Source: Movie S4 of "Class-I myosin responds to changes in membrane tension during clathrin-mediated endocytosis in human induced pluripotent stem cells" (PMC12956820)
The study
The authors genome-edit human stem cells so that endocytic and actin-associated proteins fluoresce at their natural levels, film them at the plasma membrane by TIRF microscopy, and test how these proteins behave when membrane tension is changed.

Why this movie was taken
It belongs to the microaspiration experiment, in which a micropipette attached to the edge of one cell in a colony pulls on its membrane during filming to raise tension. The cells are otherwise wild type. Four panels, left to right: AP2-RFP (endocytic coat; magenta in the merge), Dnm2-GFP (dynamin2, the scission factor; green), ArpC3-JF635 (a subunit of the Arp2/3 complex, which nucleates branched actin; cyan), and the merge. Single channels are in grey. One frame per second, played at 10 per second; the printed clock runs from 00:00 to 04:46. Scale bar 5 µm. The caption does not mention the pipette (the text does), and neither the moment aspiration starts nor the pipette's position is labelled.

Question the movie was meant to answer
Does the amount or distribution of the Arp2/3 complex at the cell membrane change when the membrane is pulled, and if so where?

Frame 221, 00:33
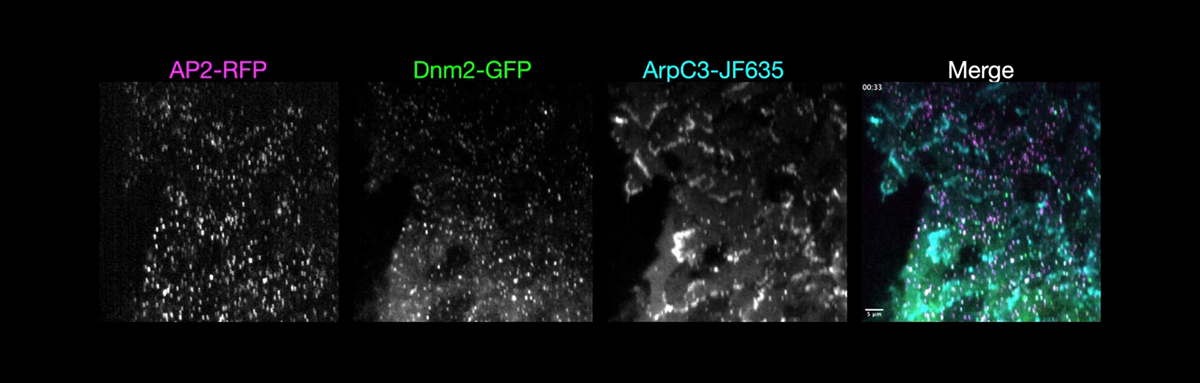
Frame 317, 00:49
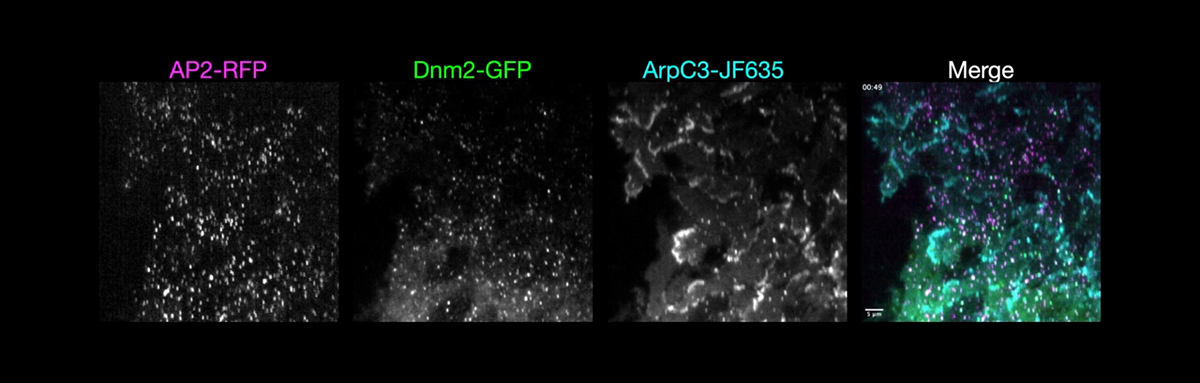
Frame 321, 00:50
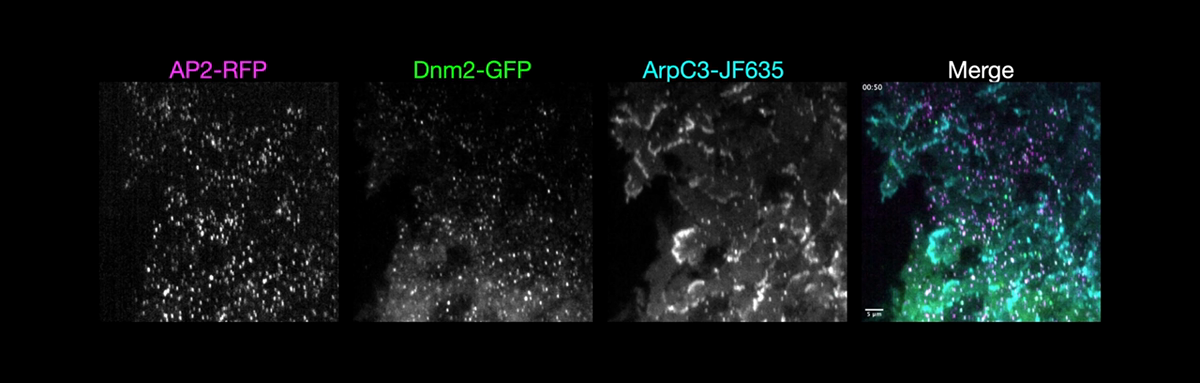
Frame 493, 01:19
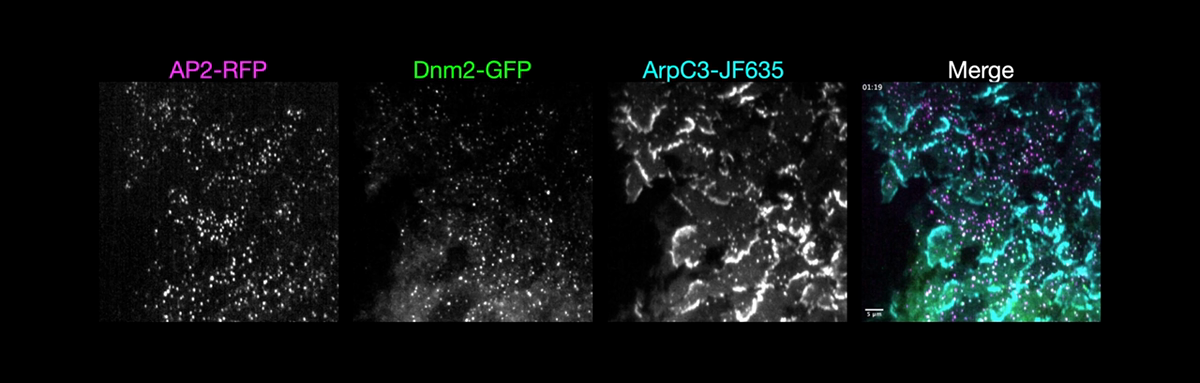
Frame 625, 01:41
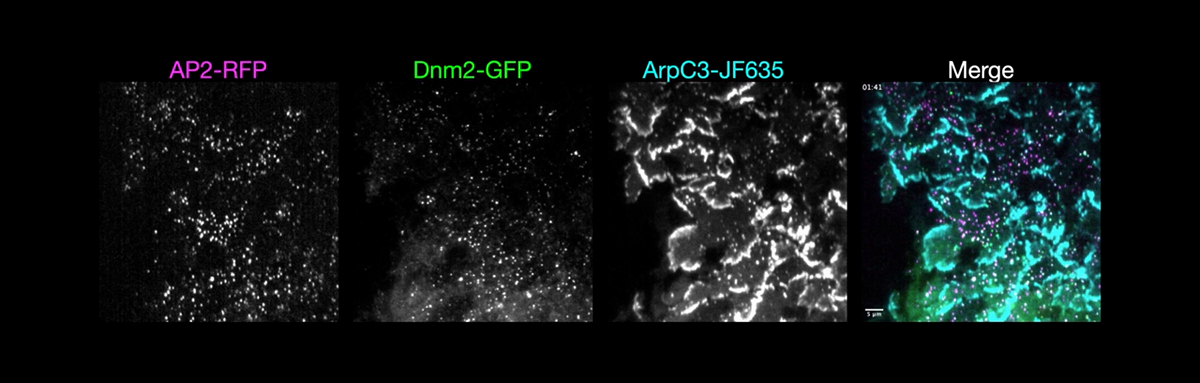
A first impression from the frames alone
Arp2/3 builds up in several neighbouring cells 15-25 s after the sudden margin loss, starting away from the withdrawn edge. Seen: the lower cell's free margin drops out within about a second at 00:34. ArpC3 ribbons then brighten from about 00:50-01:00 at contacts inside the colony, and near the gap only from about 01:10. The withdrawn margin itself gains no continuous band. Inference: if the margin loss marks the pull, this inward-first order is not what simple passive spread from the free edge predicts. It would suggest a relayed signal (junctional force, calcium, a diffusible factor) or contacts primed to respond. Alternatively the pipette may sit outside the field and the margin loss is a distant effect. A spontaneous ruffling wave remains possible because the pull is unmarked.

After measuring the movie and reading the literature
Actin response starts far from the pull
In one movie of a stem cell colony pulled at its edge by a pipette, the actin-branching Arp2/3 complex built up first in areas tens of micrometres away, while areas next to the pipette dipped and rose about 20-30 s later; the one other pulling movie, which shows myosin 1E instead, has broadly the same order.

What cannot be shown comes first. The moment of suction is unmarked, there is one ArpC3 pull, no sham contact and no membrane marker, so cause and mechanism are untested. What can be checked is the order of events, and the first reader had it right.

Fig. 3A shows the same field in brightfield, with the pipette tip on the margin that disappears. The upper part of that margin drops out at about 00:33-00:34; the rest fades over half a minute or more. ArpC3 then rises at the upper border and lower-right contacts from 40-44 s, but beside the tip only from about 76 s. Within 10 um of the tip ArpC3 falls to 0.81 by 55 s and regains baseline at 80 s; beyond 30 um it does not dip and is up 20-25% at 60 s. Over 1,659 tiles, onset falls with distance from the free edge (rho -0.25, p <0.0005 against shifted maps). The trend explains only about 6% of the variance: a patchy gradient and not a front.

The one other aspiration movie, S5, follows Myo1E: rho -0.31 with edge distance, the inner zone of the lower cell rising from 80-85 s and the tongue near the pipette reaching baseline about 140 s. Its rings are not monotonic, one distant region rises late on average, and I opened no unpulled Myo1E control. In the two unpulled ArpC3 movies, 10 of 10 pseudo-pull windows lack the gradient, so spontaneous ruffling is unlikely.

The reader's interpretation is partly supported. Simple spread from the pull does not fit, but no relayed wave was seen. I prefer a fast wide cue plus local suppression or detachment near the pipette (inference, about even odds). TIRF lift-off explains the withdrawn strip and part of the dip, though AP2 stayed near baseline at the late bay edge. Layout could also matter: tip and edge distance are confounded. Fig. 3B hints that suction began near 50 s; if so, the stated 15-25 s delay mostly disappears and the earliest rises would precede suction.

The paper reports and plots the colony-wide rise, dip and plateau as cell averages attributed to long-range tension. It does not map onset. Calcium-mediated actin reset already describes cortical actin loss then junctional and free-edge protrusions in all cells around an ablated one, and aspiration activates Rho but not Rac. What remains unprinted, as far as I searched, is the far-first order, from one movie per reporter.

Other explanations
1. Areas near the tip lift out of TIRF, hiding their rise. For: Methods say the aspirated cell often lifts; AP2 fell about 20% by 50 s at the nearby ruffle and 30% in the withdrawn strip; Dnm2 fell with ArpC3 at the bay edge. Against: AP2 at the bay edge stayed near baseline, yet ArpC3 rose only after 70-76 s. It explains the strip and part of the dip. 35% as main cause of the late near zone.

2. Cell identity or layout: cells facing the gap may respond more slowly, or contacts faster than free edges, whatever the pull does. Tip and edge distance are confounded, and edge distance correlates slightly better. No gradient at the edge of unpulled colonies shows only that it is not a constant feature of edges. 35%; not excluded.

3. Margin loss is contact or pipette movement and suction starts later (about 50 s). Fig. 3B falls before its marked zero, and its bumps at about 88 and 147 s would match this movie's flashes at 138 and 197 s if zero were about 50 s. Read by eye from a pooled plot; the equally strong flash at 130 s has no clear match. If true, the 15-25 s delay largely vanishes for far areas and some rises (40-44 s) would precede suction. 40%.

4. Spontaneous ruffling. For: unpulled colonies have 450-750 rising tiles per window. Against: mean ratio 1.04 and 0.89, no edge gradient in 10 of 10 windows, flat S4 baseline before 33 s. 7%.

5. Slow relayed wave moving out from the pull. Apparent order is the reverse; no front found. 10%.

6. Threshold or amplitude bias. Partial correlations are as strong as raw ones. Under 5%.

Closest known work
Nearest: PMC5140269 (opened at passages), calcium-mediated actin reset. Same: sudden stimulus, transient cortical actin loss, then protrusions at junctions and free edges, in all cells around an ablated one. Differs: Lifeact, MCF-7, ablation or ATP; passages read give no onset order by distance and no pipette pull. Left as new: only the far-before-near timing of ArpC3 after an edge pull.

PMC12956820 (source, opened): same data; colony-wide rise, not its spatial order.

PMC13279283 (passages opened): aspiration raises Rho and does not activate Rac; Rho contraction activates Rac distally. Same: action at a distance. Differs: within single cells, mainly HL-60, not across a colony.

PMC4900667 (abstract only): membrane tension limits actin assembly at long range in neutrophils.

PMC10173786 (abstract only): lamellipodia-like protrusions at epithelial junctions; explains ribbon form, not timing.

PMC7810754 (abstract only): neighbours reorganise lamellipodia and actomyosin around an extruding cell.

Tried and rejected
An early analysis used wrong panel bounds and was redone. First onset times used a clock about 3 s late; corrected in checks. Outward moving front: rejected. Tissue displacement as cue: no clear far-field jump, but landmark correlation falls to 0.73 near the tip by 39-43 s, so weak there. Dating suction from flashes against Fig. 3B: suggestive only. Seven literature searches found no report of the order; they match titles and abstracts of open papers only. Not done: S1/S6 control for Myo1E, cell segmentation; no calls remain.

